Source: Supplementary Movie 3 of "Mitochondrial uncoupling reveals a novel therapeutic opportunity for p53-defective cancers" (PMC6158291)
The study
The authors compare human HCT116 colon cancer cells with and without the p53 gene and test how they respond to niclosamide, a proton carrier of the mitochondrial membrane, and to other compounds.

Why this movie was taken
It belongs to a set of live calcium recordings with niclosamide, an inactive analog, the known mitochondrial uncoupler FCCP, or the solvent DMSO. The supplementary list gives this one as HCT116 p53-/- cells with FCCP; the main text numbers the FCCP movies differently, so the treatment is not fully certain. Cells were loaded with the dye Fluo-4 AM (green, brighter when cytosolic calcium rises). Single widefield fluorescence panel, 37 °C. For niclosamide, analog and DMSO, the compound was added 1 min after the start; FCCP was presumably handled the same way. The printed clock runs from 00:00 to 10:00, probably min:s. The methods state one image every 10 s, but the file holds more distinct frames than that. Scale bar 20 µm.

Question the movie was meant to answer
Does Fluo-4 fluorescence in these cells change during the recording, and if so when, where, and in which cells?

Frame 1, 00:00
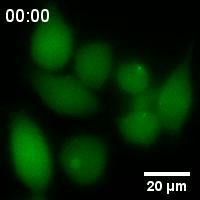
These human colon cancer cells, reported to lack p53, normally hold cytosolic calcium near 100 nM, while the endoplasmic reticulum and the outside medium hold thousands of times more. Pumps in the plasma membrane and ER keep it low, and mitochondria take calcium up through their uniporter, drawn by the negative inside potential that proton pumping builds. An uncoupler such as FCCP, the listed treatment, carries protons back across the inner membrane and collapses that potential. Mitochondria should then lose calcium and stop buffering it, and falling ATP could slow the pumps, so the recording asks whether cytosolic calcium rises.

At the start, presumably before the compound is added, the cells look to be at baseline: about eight distinct cells, plus a faint one among the right-hand group, show smooth, diffuse Fluo-4 signal through the cell body. The elongated cell at lower left is brightest, but Fluo-4 reads a single wavelength, so dye loading and cell thickness could explain this as well as calcium; each cell must be compared with itself. Small bright spots in a few cells, and a larger one in the round cell at the bottom, are probably dye trapped in organelles, although a single frame cannot exclude local calcium signals.

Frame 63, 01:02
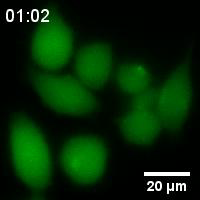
Every visible cell begins to raise its cytosolic calcium together in the last 2 s of this interval: between 01:00 and 01:02 Fluo-4 steps up by roughly 10 to 20% throughout each cell body, the right-hand cells included. The round cell at the bottom has a head start. It brightened gradually through the first minute, by nearly half before 01:00, while the right-hand and lower-left cells dimmed by about 10 to 20%, so the cells were not all quiet beforehand. Those opposite drifts argue against a field-wide change in illumination during that minute.

The bottom cell's early climb precedes the presumed addition and is probably spontaneous calcium activity. The shared step falls just after it. A fast-acting uncoupler could be starting to release mitochondrial calcium, with ER release or entry from outside probably adding to it; fluid disturbance during addition could look the same this early.

The bottom cell's bright spot stayed in place throughout the minute, which favours trapped dye over a brief local calcium release.

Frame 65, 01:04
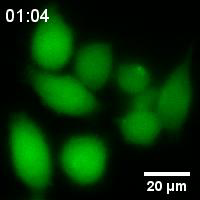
Cytosolic calcium is now climbing fast in the whole group, building on the first step at 01:02. Within about 2 s by the clock, Fluo-4 rises by about half in the middle oval and bottom cells, by about a third or more in the top-left, elongated lower-left and lower round right-hand cells, and by about a fifth in the others. These unequal gains, without changes in cell shape, argue against a lamp or focus change.

Such close timing makes independent spontaneous signals unlikely and favours a shared stimulus, probably the added compound, though fluid disturbance remains possible. Neighbours respond at very different rates, so drug arrival alone is a poor explanation; calcium stores or pump activity probably differ too. The speed suits calcium release or entry better than pumps slowing as ATP falls. Each cell brightens throughout, with no visible wave, so Fluo-4 cannot identify the source.

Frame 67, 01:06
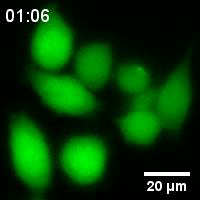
Cytosolic calcium is still climbing in every visible cell: release or entry is outpacing the pumps across the group. Each cell gains roughly a quarter of its own Fluo-4 signal in these 2 s, the lower round right-hand cell slightly more, so the slower cells, namely the upper-middle and the other right-hand cells, now rise nearly as fast in proportion as the early ones. Because the gains are so alike, this interval alone excludes a lamp change less well than the unequal gains just before it.

The cells began to rise within about 2 s of one another and differ mainly in how steeply they climb, which suits one shared stimulus acting on different stores, channels or pumps. If FCCP is acting, mitochondria could be both releasing calcium and failing to absorb calcium from the ER or outside. The cytosolic acidification it can cause would tend to weaken Fluo-4's calcium binding, so it is unlikely to explain the brightening.

The upper round right-hand cell's bright spot stands out less as its cytosol brightens, consistent with trapped dye. The brightest cells approach the display limit, which may hide further rise.

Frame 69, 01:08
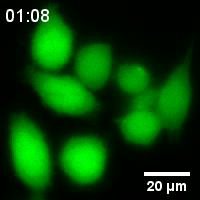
Cytosolic calcium is still rising, but the cells are now at different stages. The late responders keep climbing: the upper-middle cell and the right-hand cells, including the lower round one, gain clear Fluo-4 signal. The middle oval cell, an early responder, gains only a little and is still below the display limit, so its slowing is probably real: calcium delivery and removal are coming closer to balance. The bottom and lower-left cells look nearly clipped at their centres, so their plateau, if any, cannot be judged.

Such slowing would be expected as stores run down, or as calcium-calmodulin activates the plasma membrane pump and ER pumps speed up, provided ATP is still available. Fluo-4 also responds less as it fills with calcium, which could flatten the curve. The different gains weaken the lamp-change explanation left open in the last interval. No cell has begun to recover, so the trigger probably persists, although 8 s after the presumed addition is too early to separate a brief transient from a sustained rise.

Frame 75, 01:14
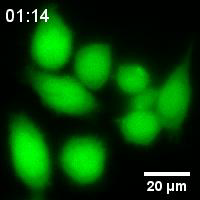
Calcium is now moving in opposite directions across the group. The late responders are still filling: Fluo-4 brightens steadily in the upper-middle cell, the upper round and spindle-shaped right-hand cells and the faint cell between them, while the lower round one is levelling off. The middle oval cell and the bottom cell, which led the response, have begun to dim slightly. Opposite changes in neighbours are hard to explain by lamp drift or bleaching.

In the early cells, removal has probably just overtaken supply. The plasma membrane and ER pumps are the likely agents, helped by shrinking release. If FCCP has disabled mitochondrial uptake, these pumps must still have ATP, which glycolysis could supply in colon cancer cells. The decline so far is small, so it could still settle to a raised plateau.

Because the first to rise are the first to fall, each cell seems to run its own calcium transient, offset by seconds. A continuing stimulus remains possible, but persistent elevation no longer supports it in every cell. The lower-left and top-left cells remain too near the display limit to judge.

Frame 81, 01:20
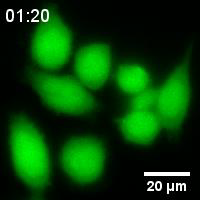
Calcium removal is now clearly winning in the early responders. The bottom and middle oval cells lose about 15% of their Fluo-4 signal steadily over these 6 s, and the top-left cell now dims too. The lower-left cell comes off the display limit and falls by about 6%, so it has also passed its peak. Meanwhile the upper-middle, upper round and spindle-shaped right-hand cells and the faint cell between them still gain signal, while the lower round one stays nearly level.

The decline strengthens the case for staggered transients, though none has yet finished. Dimming spans each cell body without shrinkage, which suits calcium leaving the whole cytosol; whether pumps return it to the ER or export it cannot be told. If pumping explains the fall, ATP has not run out within about 20 s of the presumed addition.

FCCP-driven acidification could also dim Fluo-4, but it would have to affect neighbours at different times; dye leakage faces the same difficulty. The late cells' continuing rise suggests slower release or weaker clearance, not just a later start.

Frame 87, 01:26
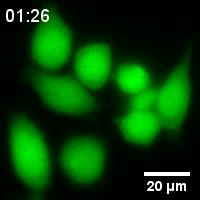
The group is splitting further: the early responders keep clearing calcium while all the right-hand cells and the upper-middle cell still gain it. The middle oval and bottom cells lose about another 15% of their Fluo-4 signal over these 6 s, and the top-left and lower-left cells fade more gently. The upper round right-hand cell and its faint neighbour gain about 10%, and the spindle-shaped, lower round and upper-middle cells about 5%, so none of the late responders has yet levelled off.

The upper-middle and middle oval cells lie side by side yet stay out of step, so calcium is probably not equalizing between them, and each cell's own release and pumping sets its course. The early cells' smooth fall, with no rebound yet, suits a shrinking supply met by working pumps. Whether they return to baseline or settle above it is still open. The upper round cell's centre is now at the display limit, which may hide its peak.

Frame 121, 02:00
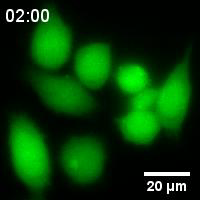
The early cells stop partway through their recovery while the late cells reach their peaks, so calcium stays above its earlier level everywhere. The middle oval and bottom cells keep dimming until about 01:40 and then hold nearly level, with about a quarter of their rise remaining; the top-left and lower-left cells settle onto higher shoulders in the same period. The upper-middle cell peaks near 01:30 and then falls steadily. The right-hand cells still brighten at first, peak between about 01:38 and 01:52, and are just starting to fall by 02:00, the lower round one most clearly. The upper round cell's centre is clipped for most of this time, so its true peak is hidden.

A shoulder after a fast fall suggests two phases: a brief release, then a weaker continuing supply that the pumps only balance. Store-operated entry could provide it, as could continued leak from mitochondria or ER; the dye cannot tell these apart. Bleaching alone cannot explain such different courses. Working pumps still fit the partial recoveries, so ATP has probably not collapsed about a minute after the presumed addition.

The bottom cell's bright spot has re-emerged where it was before the rise, supporting trapped dye unmasked as cytosolic calcium falls.

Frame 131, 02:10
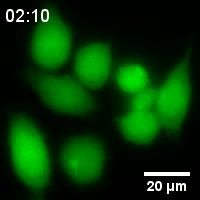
Calcium clearance has overtaken supply across the whole group, fastest on the right. Over these 10 s the lower round cell loses almost a fifth of its Fluo-4 signal, the spindle-shaped, upper round and faint cells more than a tenth, and the upper-middle cell about as much. The top-left cell falls by about 7%, and the middle oval, bottom and lower-left cells, which had been holding on their shoulders, begin to slip by about 4 to 5%. The upper round cell has come off the display limit. Some of the faint cell's loss could be less blurred light from its neighbours.

Cells that peaked half a minute apart are now falling together, which suggests that the continuing supply, release or entry, is waning in all of them. The losses differ about fourfold, which a lamp change or bleaching would not give. The pumps must still have ATP. The right-hand cells' near-shared timing could reflect similar stores or coupling between touching cells, which the movie cannot separate.

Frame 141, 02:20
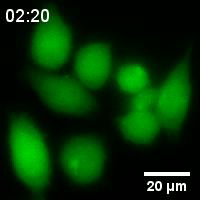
The whole group keeps clearing calcium, and the right-hand cells do so fastest: each loses about 14 to 18% of its Fluo-4 signal over these 10 s, the lower round and upper round cells most. The upper round cell, the brightest, shows the largest absolute loss across its whole body. The middle oval and upper-middle cells fall by about a tenth, the top-left cell by slightly less, and the bottom and lower-left cells by about 4%. Every responding cell has therefore passed its peak, and the middle oval cell has clearly resumed the recovery it had paused.

A release or entry phase that has waned everywhere fits this. The unequal losses, about fourfold between cells, mean that bleaching or lamp drift explains the right-hand recovery poorly. Continued pumping suggests that ATP also remains sufficient about 80 s after the presumed addition, though whether calcium goes to the ER or out of the cell stays unknown. The lower-left cell is still bright and falling slowly, but its high starting signal makes its remaining calcium hard to judge.

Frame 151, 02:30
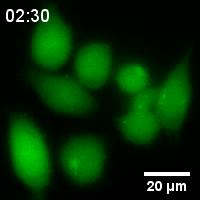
All the cells keep clearing calcium, and the right-hand ones are now well into recovery. The right-hand cells each lose about 15 to 19% of their Fluo-4 signal over these 10 s, the upper round cell most. The upper-middle cell falls by about 12%, and the top-left, middle oval, bottom and lower-left cells by about 5 to 7%. Pumping therefore exceeds supply throughout the group, with most left to clear where the rise came late, and no cell shows a second rise.

As the cytosol dims, small bright points stand out in the spindle-shaped cell, the faint cell and the edge of the lower round cell, and the upper round cell's older spot is clearer again. These are probably dye in organelles, unmasked as at the bottom cell. The spindle-shaped cell's point is distinctly sharper by the end, however, so organelle movement or a small focus shift may contribute. A local calcium release there is possible but cannot be separated from these.

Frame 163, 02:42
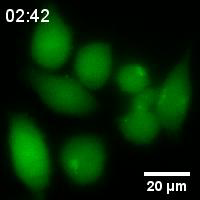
Calcium recovery continues in every cell and is nearly complete in some. Over these 12 s the right-hand cells each lose about 17 to 20% of their Fluo-4 signal, dimming across the cell body, and all the other cells lose about 8 to 10%. The bottom cell is back to the level it had just before the shared rise, and the middle oval and lower round cells have only about a tenth of their rise left. Release or entry therefore remains weaker than pumping, with no second rise, so ATP probably still suffices about 100 s after the presumed addition.

The spindle-shaped cell's sharp point blurs within about 2 s and stays as a faint streak, with no calcium rise spreading from it. That suits a dye-filled organelle moving in depth or a slight focus change, although a very brief local release cannot be excluded. The upper round cell's spot instead stands out more as its cytosol dims, supporting trapped dye, though the same movement or focus effects could sharpen it.

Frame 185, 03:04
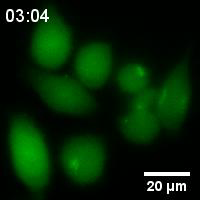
The cells are reaching the end of their calcium recovery. Over these 22 s the right-hand cells still lose the most Fluo-4 signal, about 15 to 24% each, falling smoothly with no rebound, and the others lose about 8 to 12%. By 03:04 the top-left, middle oval, spindle-shaped, lower round and bottom cells are at or within about 5% of the levels they held just before the shared rise, and the upper round and faint cells are within about 10%. The upper-middle and lower-left cells still keep almost a fifth of their rise. Pumping still exceeds release or entry, so ATP probably remains sufficient about 2 min after the presumed addition.

The spots in the upper round and bottom cells stand out more as the cytosol around them fades, as expected for dye trapped in organelles; the bottom cell's spot now exceeds its surroundings by more than it did in the first minute, so the organelle may also have gained dye or calcium. The spindle-shaped cell's streak persists in nearly the same place, which makes the brief local calcium release considered earlier less likely, although Fluo-4 cannot identify the organelle.

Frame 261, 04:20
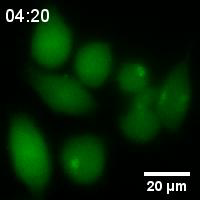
The upper-middle cell runs a small calcium transient of its own while the rest of the group settles. Its Fluo-4 signal, drifting down until about 03:56, rises by about 15% across the whole cell body in some 12 s, peaks near 04:08, and has nearly fallen back by 04:20. Its neighbours do not follow, so this is neither a lamp change nor a new shared stimulus. A brief ER discharge or pulse of entry, then pumping, would give this time course.

The other cells finish their recovery: most of the remaining decline comes before about 03:40, after which supply and pumping look almost matched. The lower-left cell falls by about 15% and the right-hand cells by similar amounts, the lower round one to below its level just before the shared rise. If the pumps were failing for lack of ATP, calcium should creep up and stay up, and it does not by about 3 min 20 s after the presumed addition. In pancreatic cancer cells the plasma membrane pump runs on glycolytic ATP and mitochondrial inhibition has little effect (PMC3861649); these cells may do the same. Bleaching or dye leakage could account for part of the slow losses.

The bottom and upper round cells' spots persist but change shape, and the small point at the lower round cell's edge fades from view, with no calcium rise spreading from them.

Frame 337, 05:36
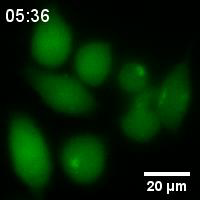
The cells now hold cytosolic calcium within a narrow range, with small slow drifts that differ from cell to cell. The upper-middle cell completes the fall of its small transient by about 04:24. The bottom and middle oval cells brighten by roughly a tenth over these 76 s, the middle oval in two low bumps, and the lower-left, spindle-shaped and lower round cells also edge up, while the upper round cell dims by about a tenth. These changes are small beside the two- to threefold shared rise, and slight focus or position shifts could contribute, since the cells move slightly.

The absence of a general fade means that bleaching and dye leakage are probably slow here. A small creep in several cells could be calcium regained as entry refills their stores. It is far from the continuing climb expected if pumps were starved of ATP, about 4.5 min after the presumed addition. ATP supply therefore still seems adequate, although Fluo-4 does not report ATP or mitochondrial potential, and the uncoupling itself remains unproven here.

The bright spots keep their places within the bottom, upper round and spindle-shaped cells with only small changes of shape, which still fits dye in organelles.

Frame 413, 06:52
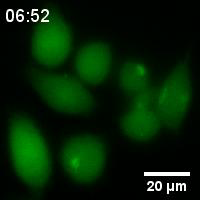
The cells keep cytosolic calcium in a narrow range for a further 76 s, but not perfectly steady. The lower round right-hand cell brightens by about 15% between about 06:10 and 06:30, dips, and brightens again by 06:52, while the adjoining upper round cell stays flat. The lower-left cell swells slowly by less than a tenth to about 06:22 and falls back, and the upper-middle cell drifts down. No shared rise follows. Such uncoordinated, small changes suit weak spontaneous calcium activity in single cells, although slight movement in depth could mimic the smallest of them. Almost 6 min after the presumed addition, pumping still keeps pace with supply.

If the transient drew on the ER, partly emptied stores could open store-operated channels. In other cell lines FCCP inhibits this entry, though it does so equally without the mitochondrial calcium uniporter, so lost mitochondrial buffering alone does not explain that (PMC8496184). Little entry would fit FCCP, but refilled stores, or entry matched by pumping, would look the same.

The spots in the upper round and bottom cells stay in place but become more elongated, and no cytosolic rise spreads from them. Dye-filled organelles that shift or turn, or slight focus drift, remain more likely than local calcium release.

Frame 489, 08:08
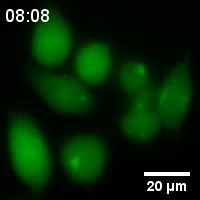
The upper-middle cell raises its cytosolic calcium alone again, about twice as strongly as in its small transient near 04:08. Its Fluo-4 signal creeps up slightly from about 07:10, then climbs by about a quarter across the whole cell body from 07:48 to 08:02 and remains high at 08:08, while its outline changes little. The lower-left and top-left cells brighten by less than a tenth, and the middle oval cell beside it does not follow, so a lamp change or a new field-wide stimulus is unlikely.

Release or entry has probably outrun pumping in this one cell. Refilled ER stores discharging again, or store-operated entry, could do this; so could failing pumps, though a rise within seconds after minutes of balance fits that less well. Two solitary rises about 4 min apart point to intermittent signalling in this cell but do not establish an oscillation, and the link to the compound is uncertain.

A small bright point appears in the middle oval cell at about 07:18 and persists without calcium spreading from it, which suits a dye-filled organelle moving into focus.

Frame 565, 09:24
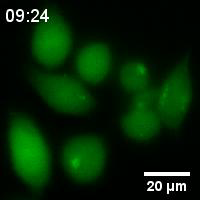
The upper-middle cell clears most of its latest calcium rise, then starts a smaller one, while a second cell becomes active. Its Fluo-4 signal drops by more than a tenth, mostly between about 08:28 and 08:38, climbs back by about 10% to a lower peak near 08:54, and eases down again by 09:24. The fall took about 10 s once it began in earnest, as expected when release or entry stops and pumps remove the calcium.

The lower round right-hand cell brightens across its whole body by about a fifth from about 08:40, peaks near 09:06, and has lost about half of that gain by 09:24. Its upper round and faint neighbours stay nearly level, so this is probably its own calcium transient. The middle oval cell brightens slightly and slowly.

These recoveries weaken the failing-pump explanation raised at 08:08: both cells can still export or store calcium about 8 min after the presumed addition, so ATP probably remains adequate. ER discharge and a pulse of entry both still fit. Neighbours following different courses rule out bleaching or lamp drift as the cause. The middle oval cell's point persists in place, still fitting dye in an organelle.

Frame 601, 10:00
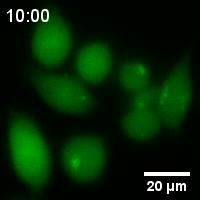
The upper-middle cell raises its calcium once more, briefly. Its Fluo-4 signal edges up from about 09:28, brightens by about a tenth across the whole cell body by 09:42, holds for some 14 s, and falls sharply from 09:56, mostly recovered by 10:00. The rise is smaller and shorter than the one near 07:50. The lower round right-hand cell meanwhile finishes clearing its own transient, back to its level before 08:40. These opposite changes make a lamp change unlikely.

This is the upper-middle cell's fourth solitary rise since the shared response, after those near 04:08, 07:50 and 08:54. The intervals run from under a minute to about 4 min, so the activity is repetitive but irregular. Cyclic ER release through IP3 receptors, with pumps refilling the store, could produce this; pulses of entry remain possible. The quick recoveries again suggest adequate ATP almost 9 min after the presumed addition.

The other cells stay close to steady. Overall, the movie shows a shared transient in every visible cell, then late, uncoordinated activity clearly in two. By itself it cannot prove that FCCP or mitochondrial calcium caused either.

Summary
Cells keep cytosolic calcium low by pumping it into the ER and out across the plasma membrane, while energized mitochondria buffer part of it. An uncoupler such as FCCP, the listed treatment, should remove that buffering and could release mitochondrial calcium. In the first minute these HCT116 cells were not all quiet: the bottom cell's Fluo-4 signal climbed by nearly half, while the right-hand cells dimmed. Just after the presumed addition at 01:00, every visible cell began to rise by 01:02 and reached two to three times its earlier signal. The bottom, middle oval, top-left and lower-left cells peaked by about 01:12, fell, and paused on a shoulder from about 01:40. The upper-middle cell peaked near 01:30 and the right-hand cells between about 01:38 and 01:52. From about 02:00 all declined together, nearly complete by about 03:20. The upper-middle cell then raised calcium alone near 04:08, 07:50, 08:54 and 09:42, and the lower round cell near 09:06. Supply apparently outran removal and then waned in two phases, while pumping continued. That suggests ATP was sufficient, but neither ATP nor mitochondrial potential was measured.

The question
Yes. Fluo-4 rises in all eight distinct cells and apparently in the faint ninth, throughout each cell body and without a visible wave. Comparing 01:00 with 01:14 shows the rise; 01:02 to 01:08 show a shared start with unequal speeds. The 02:00 frame shows the middle oval and bottom cells on their shoulders beside still-bright right-hand cells, and 04:20 shows the recovery. The movie answers when, where and in which cells clearly, although clipping hides some peaks. It holds no control itself, but companion movies help. Solvent-treated p53-/- cells show no shared rise at 01:00, only transients in single cells at other times. The inactive analog gives a brief, roughly 10% rise near 01:04. FCCP on p53+/+ cells gives a shared rise just after 01:00 with recovery over about 3 min, as here, whereas niclosamide acts later, peaking near 03:10. This supports FCCP as the treatment and compound action as the cause, but the calcium source stays unknown.

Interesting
The upper-middle cell's four late rises, and the lower round cell's one, could reflect IP3-driven ER release or pulsed entry. I am confident of the rises but not of a rhythm. Single cells also fire under solvent, so a link to the compound is doubtful. Longer paired recordings, IP3 receptor block or calcium-free medium would test this.

The early cells' fall pauses at a shoulder, then every cell declines from about 02:00 although their peaks differ by half a minute. A first release followed by a weaker supply that ends everywhere at once would explain it. The shapes are clear but the two sources are a guess. Calcium-free medium, or blocking store-operated channels, would separate release from entry.

By 04:20 the right-hand cells are dimmer than at 00:00, but much of this loss came before the addition. Measured from just before 01:00, only the lower round cell ends clearly lower, and it later recovers. Lasting dye loss is therefore unlikely; a brief calcium undershoot, acidification or a small focus shift remains possible. A ratiometric indicator with a pH sensor would decide.

